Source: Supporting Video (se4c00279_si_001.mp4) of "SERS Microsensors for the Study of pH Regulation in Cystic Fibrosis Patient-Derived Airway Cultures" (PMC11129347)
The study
The authors grow human nasal epithelial cells from donors with and without Cystic Fibrosis as air-liquid interface (ALI) cultures, which after 21 days form a layer including ciliated and mucus-secreting cells. They place optical pH microsensors (SERS-MS: 20 µm polymer beads coated with gold nanoparticles and a pH-sensitive molecule) in the thin liquid on the apical surface and read local pH by Raman spectroscopy.

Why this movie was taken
It accompanies a bright-field still of microsensors lying on the apical surface of an ALI. There is no stain or fluorescent marker. For measurements, live cultures were inverted and viewed through the insert membrane with a 60x water immersion objective; the movie was probably taken this way. The large, round, dark-rimmed objects are most likely the 20 µm microsensors. The thin white crossed lines seem to be a display overlay. Donor, frame interval and duration are not given; there is no scale bar.

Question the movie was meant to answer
How do the microsensors behave, and what does the cell surface around them do, while they sit in the airway surface liquid?

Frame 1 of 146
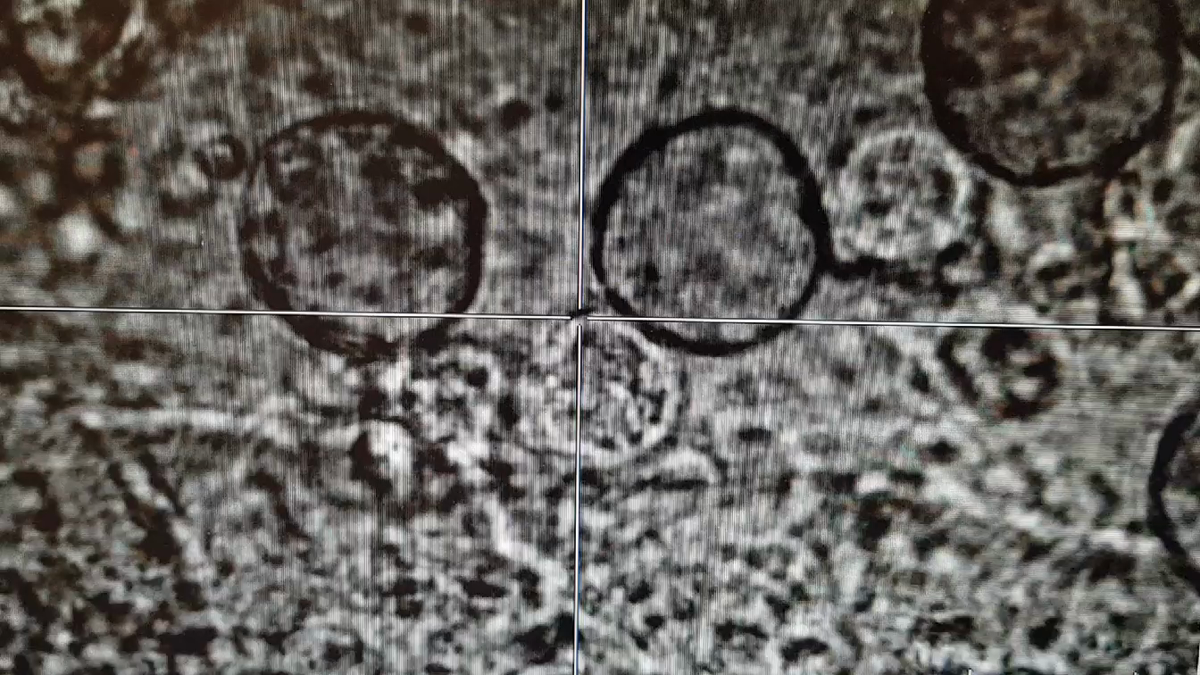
A human nasal epithelium is being viewed at its apical face, where in mature air-liquid cultures ciliated cells beat in a thin periciliary fluid and secretory cells supply the mucus above it. CFTR in the apical membrane passes chloride and bicarbonate, so in other airway work its loss in Cystic Fibrosis leaves the liquid poorly hydrated and, in many though not all studies, more acidic. The microsensors are meant to report that pH locally, so it matters whether they stay in one place and touch living, active cells.

Here at least four dark-rimmed spheres of similar size, most likely the 20 µm sensors, lie separately among the cells. Such a bead is about three times as tall as a cilium (roughly 7 µm), so it probably rests on ciliary tips or mucus rather than sinking between cilia. Granular rounded bodies about half a bead wide sit against the sensors; that is cell-sized, and they could be bulging apical cells, shed cells or mucus-bound debris. The finely mottled ground is probably the apical surface, with individual cilia and cell borders unresolved. One bead's rim continues into a dark strand, perhaps mucus or debris. A single frame cannot show whether cilia are beating or beads are held.

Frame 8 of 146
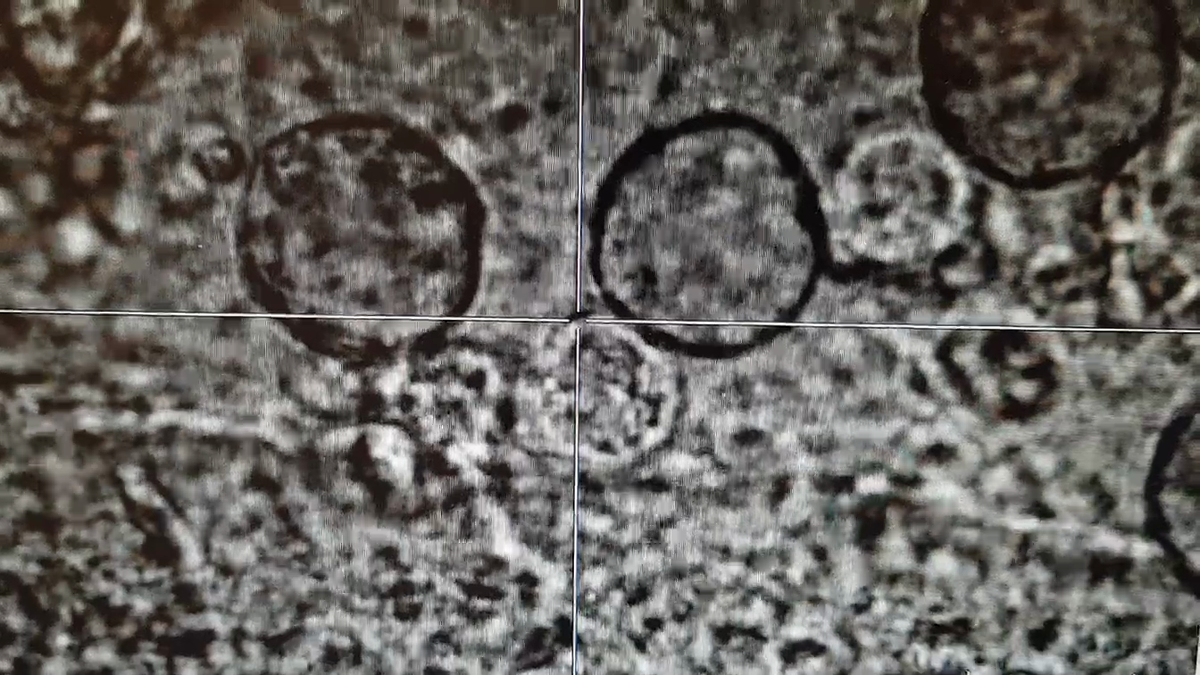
The sensors stay held in the surface layer: the beads keep their spacing from one another and from the granular bodies beside them, once the shift shared with the overlay lines is discounted. The bead with the dark strand keeps that attachment. Free beads in thin liquid over beating cilia would be expected to drift, so these are probably held by mucus, by contact with cells, or by being pressed into a shallow film, although the interval may be too short to show drift.

The surface on the far side of the central granular body does move. A pale, curved streak arching off that body's outer flank shortens from its free end over several frames, and the dark line under it breaks up. Over the same frames the bright-edged clump, between that body and the neighbouring bead, shifts about 0.2 µm toward the body. A ciliary tuft, or mucus pulled by cilia, swinging through part of a stroke would do this. Screen striping and compression blur the finest texture here, and a single sweep cannot show whether the movement repeats. The granular bodies keep their outlines, which does not reveal whether they are living cells.

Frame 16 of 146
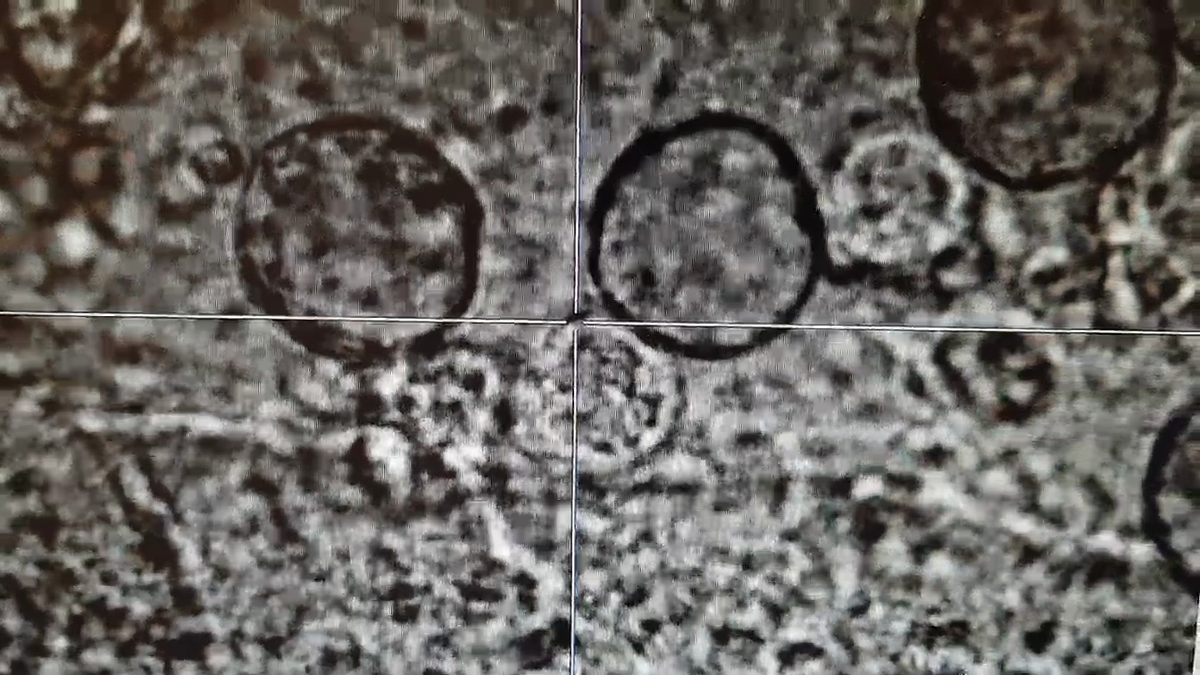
Part of the epithelium has now swung out and back, which is what beating cilia, or mucus anchored to them, would do. The shortened pale streak off the central granular body's outer flank grows out again and is fully arched by the end. The bright-edged clump beside it moves a little further toward the body and then swings back by about 0.2 µm. Counting the earlier sweep, the streak has returned to its first form after roughly 14 frames, passing through intermediate positions rather than jumping between them. The granular body itself shifts slightly with this motion, so it is attached to the moving surface or resting on it.

No grain is carried steadily in one direction, so there is oscillation but no sign of mucus transport. One cycle is still thin evidence for a regular beat, and without the frame interval its rate in beats per second is unknown.

The film still holds the sensors: beads, strand and granular bodies keep their arrangement, and each sensor keeps sampling the same patch of liquid.

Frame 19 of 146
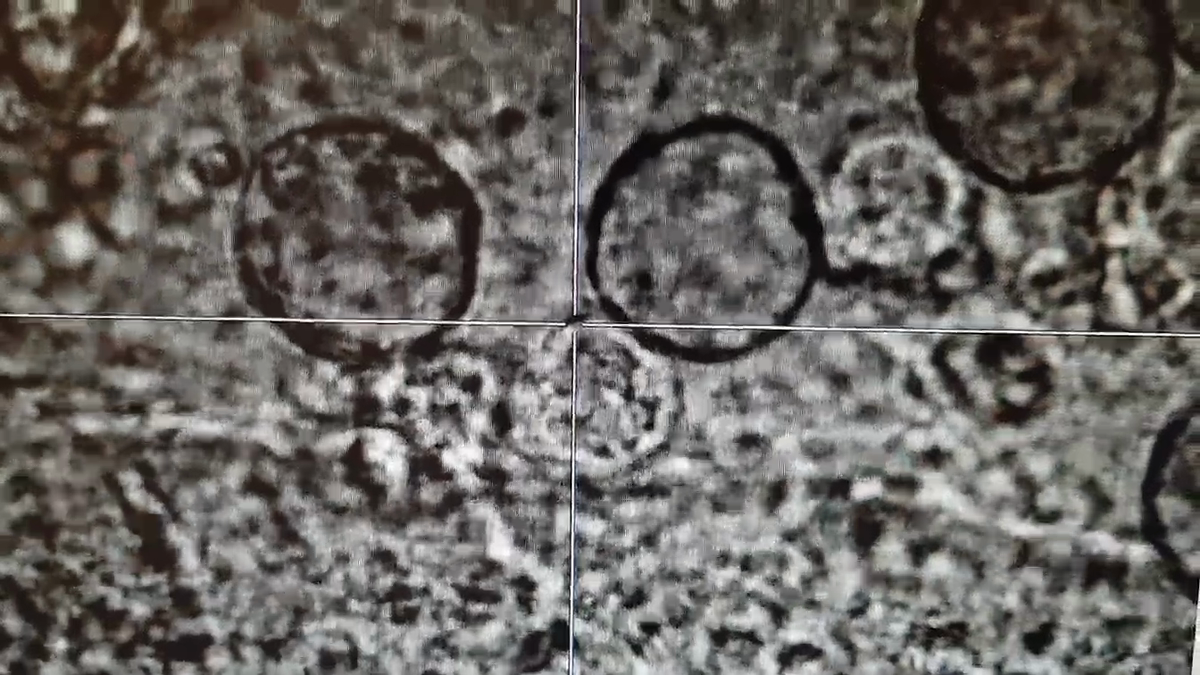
The moving patch is near a turning point, so little changes over this short stretch. The pale streak off the central granular body's outer flank stays short and dark bands lie in its place, while the bright-edged clump finishes a swing away from the body and comes almost to rest. Slowing before reversal fits an oscillating tuft or tethered mucus.

The granular body shifts slightly as a unit, but its pale rim and the arrangement of its inner grains are unchanged, so nothing streams or swells inside it. That would fit packed secretory granules in a cell, a quiescent or dead shed cell, or debris set in mucus, and these frames cannot tell them apart. The sensors and the dark strand keep their places, with no movement large enough to see.

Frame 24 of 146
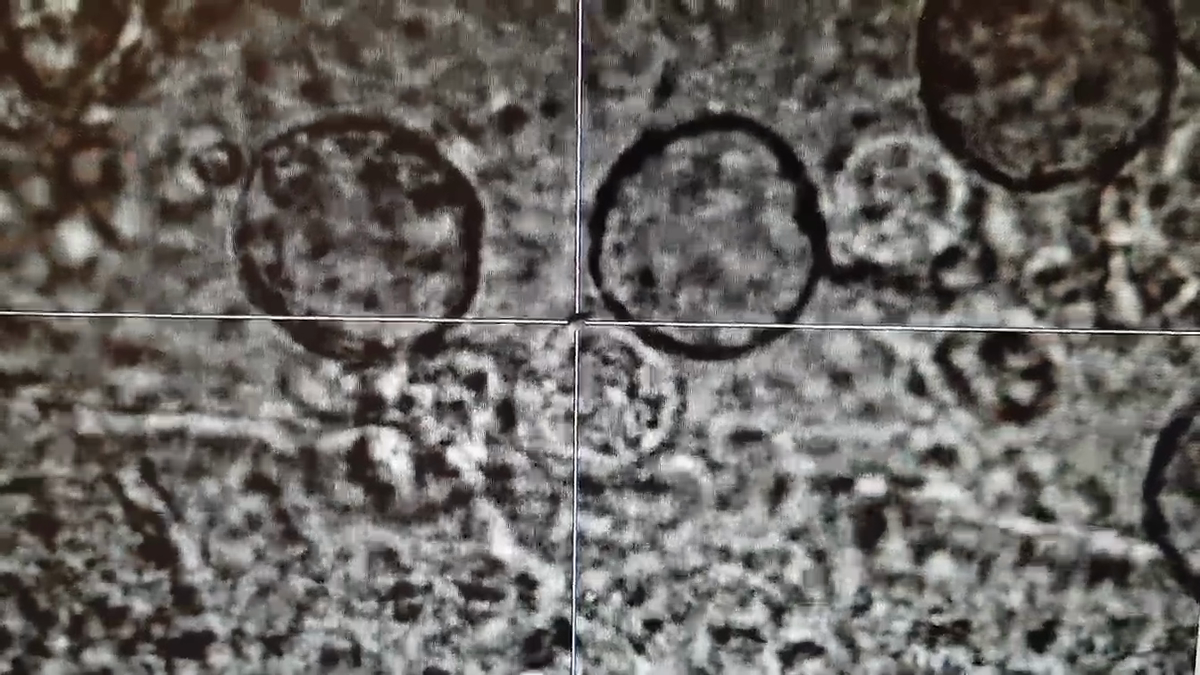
The patch beside the central granular body begins its next outward swing. Over about four frames a smooth grey area opens at the end of the short pale streak, and the streak lengthens and curls around it as a pale edge. The grey area is about 3 to 4 µm across against a 20 µm bead, too small for a whole cell but a reasonable size for a ciliary tuft, or for mucus held by one, leaning over and changing how it refracts light. Compression smooths the patch, but the curled edge builds over successive frames.

At the same time the bright-edged clump reverses and moves about 0.3 µm toward the body. Two neighbouring structures turning together make random flicker an unlikely cause.

The beads keep their spacing, and the strand and the granular body's inner grains keep their arrangement, so the force moving this patch is too weak to shift the sensors visibly.

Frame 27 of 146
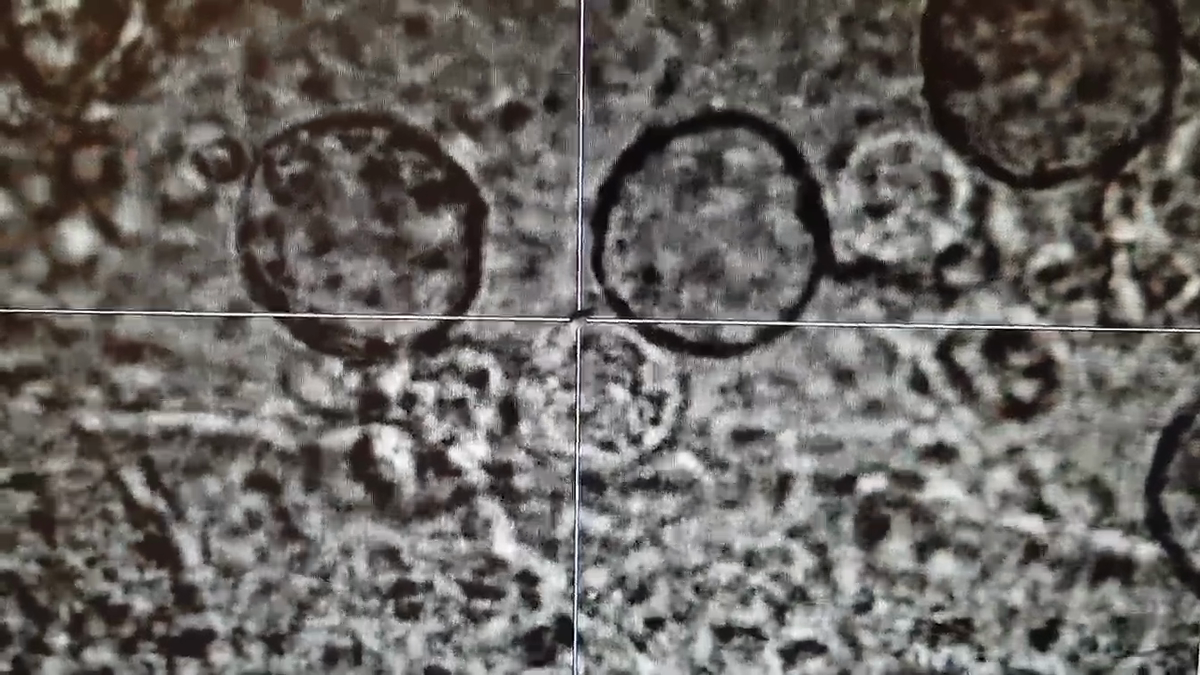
Separate parts of the surface keep moving in a set relation to one another. Off the central granular body the pale streak stays extended and straightens, while the bright-edged clump reaches the end of its swing toward the body and almost stops. Toward the edge bead, the dark clump rounds up and the pale streak running to that bead breaks into pieces.

These sites lie a bead's width or more apart, yet change within a few frames of each other. Cilia on neighbouring cells can beat in a coordinated way, with one site slightly ahead of the next, and a shared mucus sheet could also link them. Encoding of the video softens the finest detail, but the swing of the bright-edged clump is a displacement, not only a loss of contrast.

The sensors, strand and granular bodies keep their arrangement, with no mucus transport visible.

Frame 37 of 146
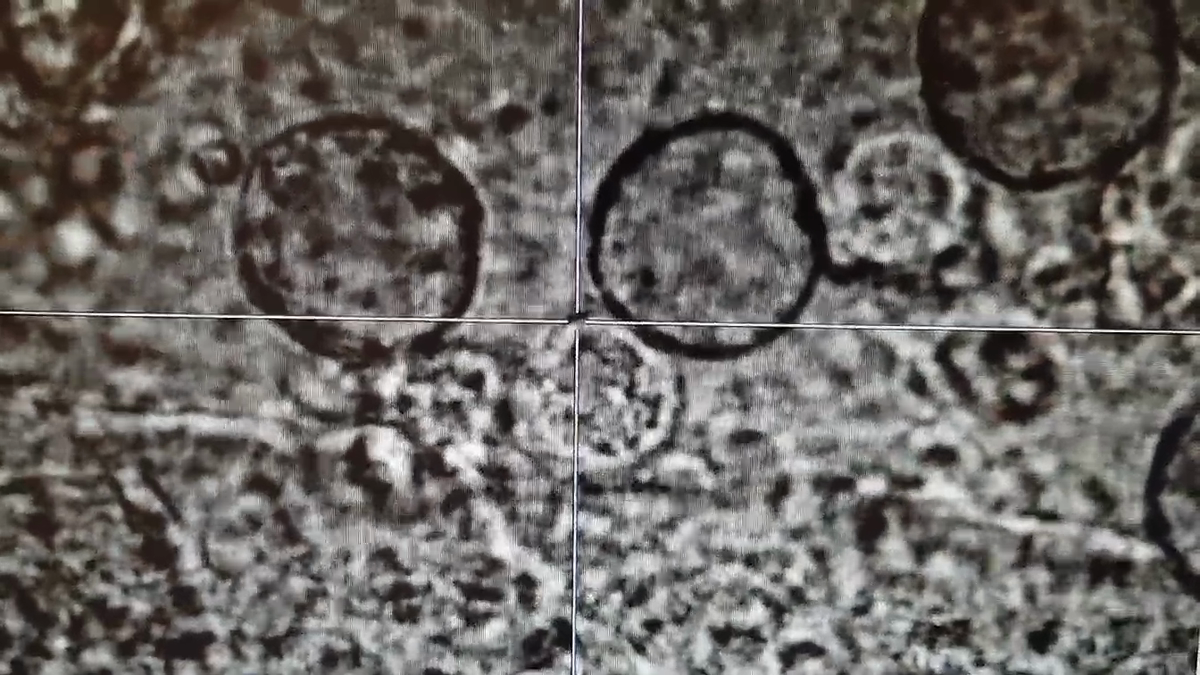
The epithelium is beating: the same patches have now gone through repeated, similar cycles. Off the central granular body the extended pale streak fades into dark bands and then grows out again by the end. The bright-edged clump swings about 0.4 µm away from the body and starts back. Toward the edge bead, the broken pale streak and dark clump re-form gradually over several frames. Each site passes through intermediate shapes, and the cycle is again about 14 frames long.

Returning to the same shapes at a regular spacing is what tethered cilia, or mucus rocked by them, do. Screen striping and compression alter fine contrast, but they would not swing the clump back and forth along one line.

Individual cilia are not resolved, so the stroke is seen through the structures it moves. The granular body shifts with the cycle by about a quarter of a micrometre, as though resting on or joined to moving cells. The sensors keep their places and show no visible drift.

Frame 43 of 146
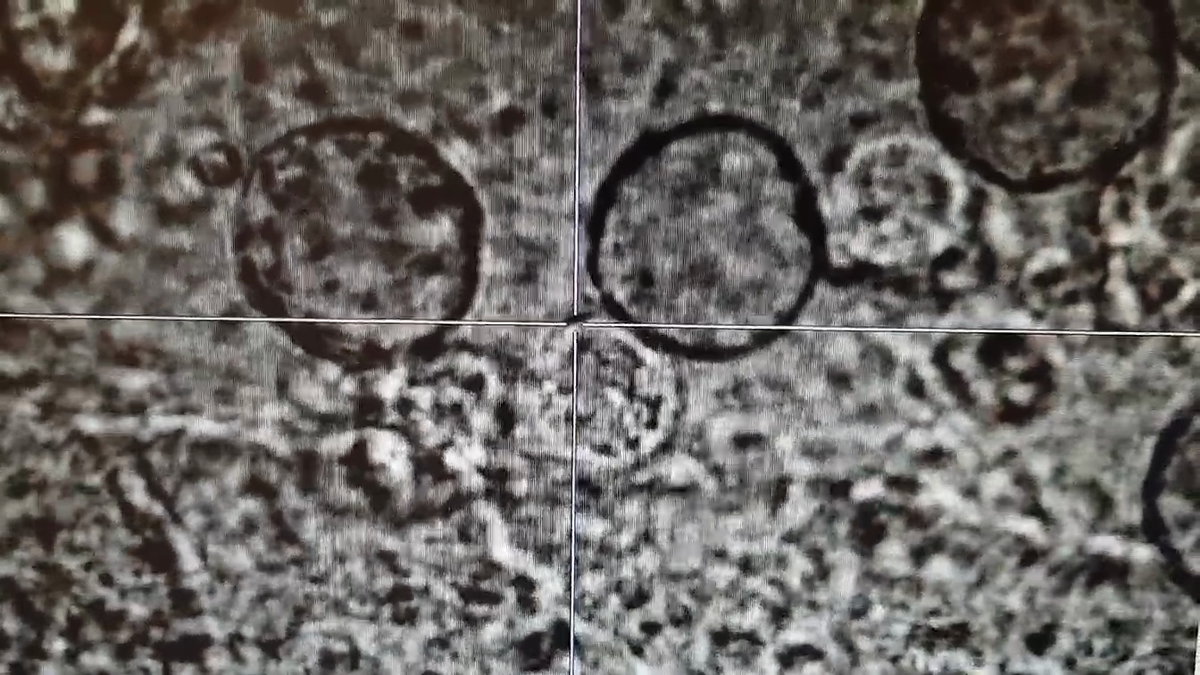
The beat continues through its third cycle. The pale streak off the central granular body stays extended, while the bright-edged clump reaches the end of its swing toward the body and turns back. Toward the edge bead the pale streak breaks up and the dark clump shrinks to a rounder core, the same state as about 14 frames earlier. The material across the field is therefore not loosening or being lost; it is at one phase of a repeated movement.

The rate in beats per second depends on the unknown frame interval. If the film were taken at an ordinary 30 frames per second, a 14-frame cycle would be about 2 beats per second. Human nasal cultures have been reported at 2 to 5 Hz at room temperature and 5 to 17 Hz at 37 °C (PMC12193728), so that would suit a cool culture, but it is only a guess.

The beads, strand and granular bodies keep their spacing, so this beating does not carry the sensors from the patch they sample.

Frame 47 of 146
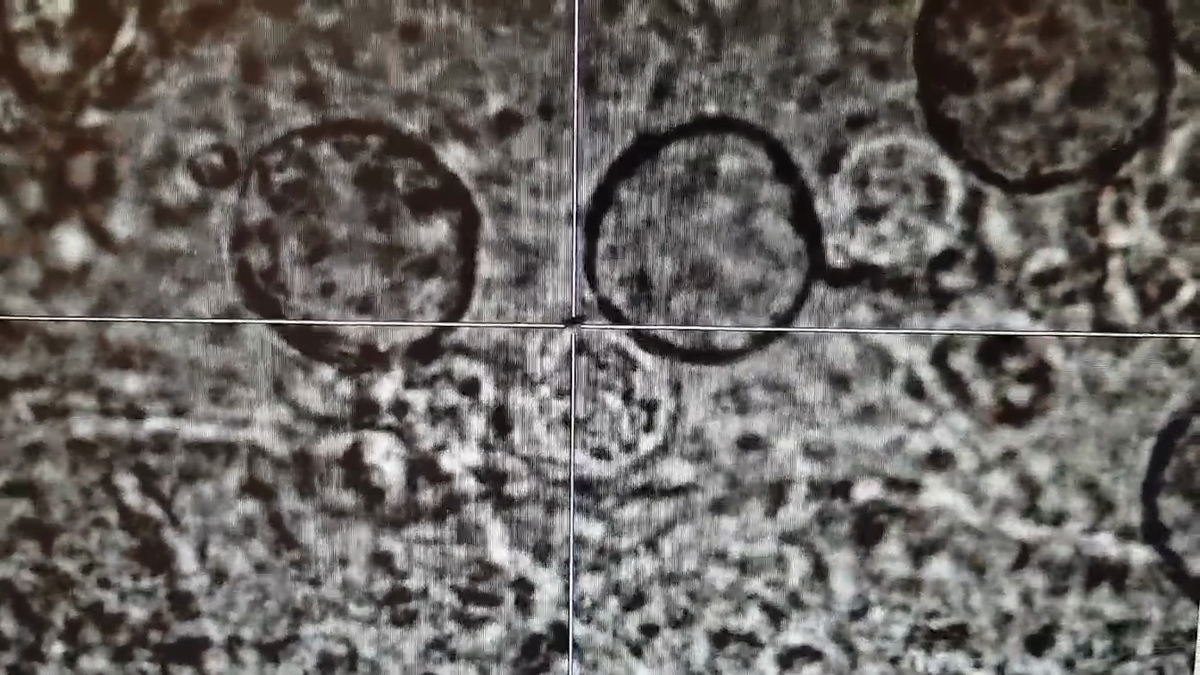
The cilia-driven patch swings back. The pale streak off the central granular body shortens and dark, gently curved bands replace it, as at the same phase of the previous cycle. Meanwhile the bright-edged clump moves about 0.25 µm away from the body in three frames. The bands are therefore a phase of the movement, probably tufts or mucus strands seen at another tilt, rather than a fixed structure coming back into view.

Toward the edge bead, the pale streak is knitting together again, so that site begins its recovery while the streak by the granular body is at its shortest. This offset fits a beat that reaches neighbouring cells at slightly different times.

The sensors, strand and granular bodies keep their arrangement, so the beads still sample the same patch, with oscillation but no mucus transport.

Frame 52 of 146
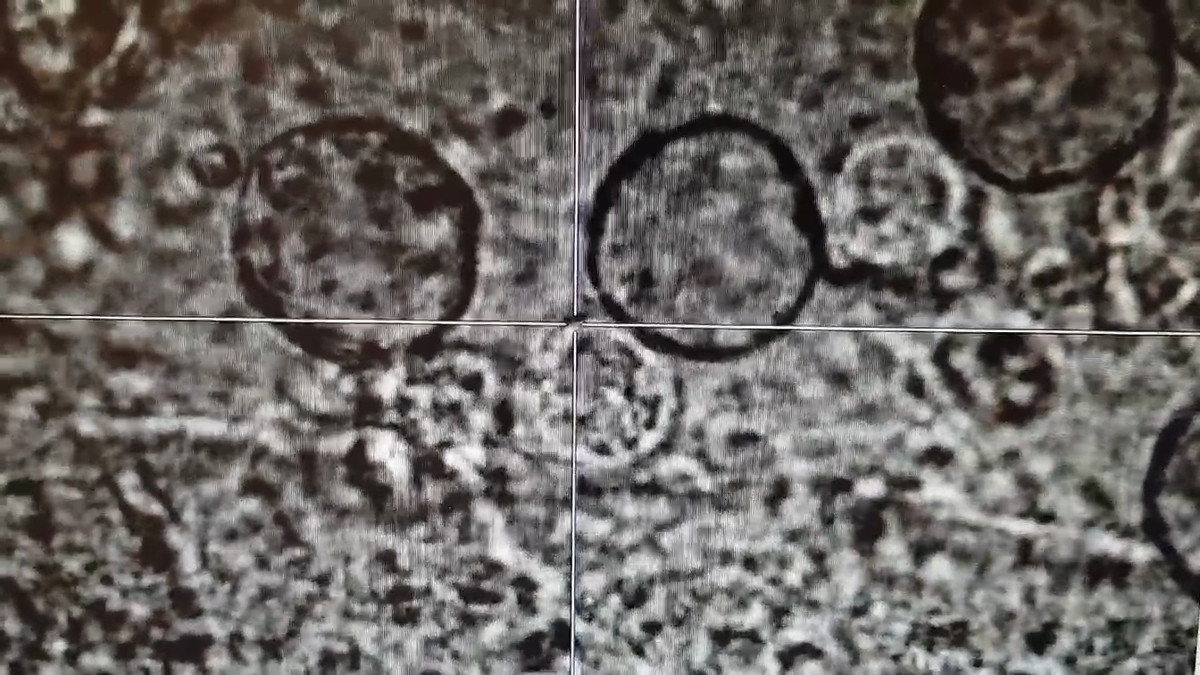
The patch beside the central granular body starts another outward swing. The dark bands there soften, the pale streak grows out again over three or four frames, and the bright-edged clump reverses and moves about 0.3 µm back toward the body. Near the edge bead the pale streak is now most continuous, a few frames before the streak by the granular body is fullest, as in the cycle before.

The granular body rocks with the beat by roughly 0.2 µm, and the dark fringe along its outer side weakens as it does so. The fringe is probably optical, depending on the body's tilt or height, so its fading is no evidence of swelling or secretion. The rim and inner grains keep their arrangement.

The sensors and the strand keep their places apart from the small shift shared with the overlay, with no visible clearance.

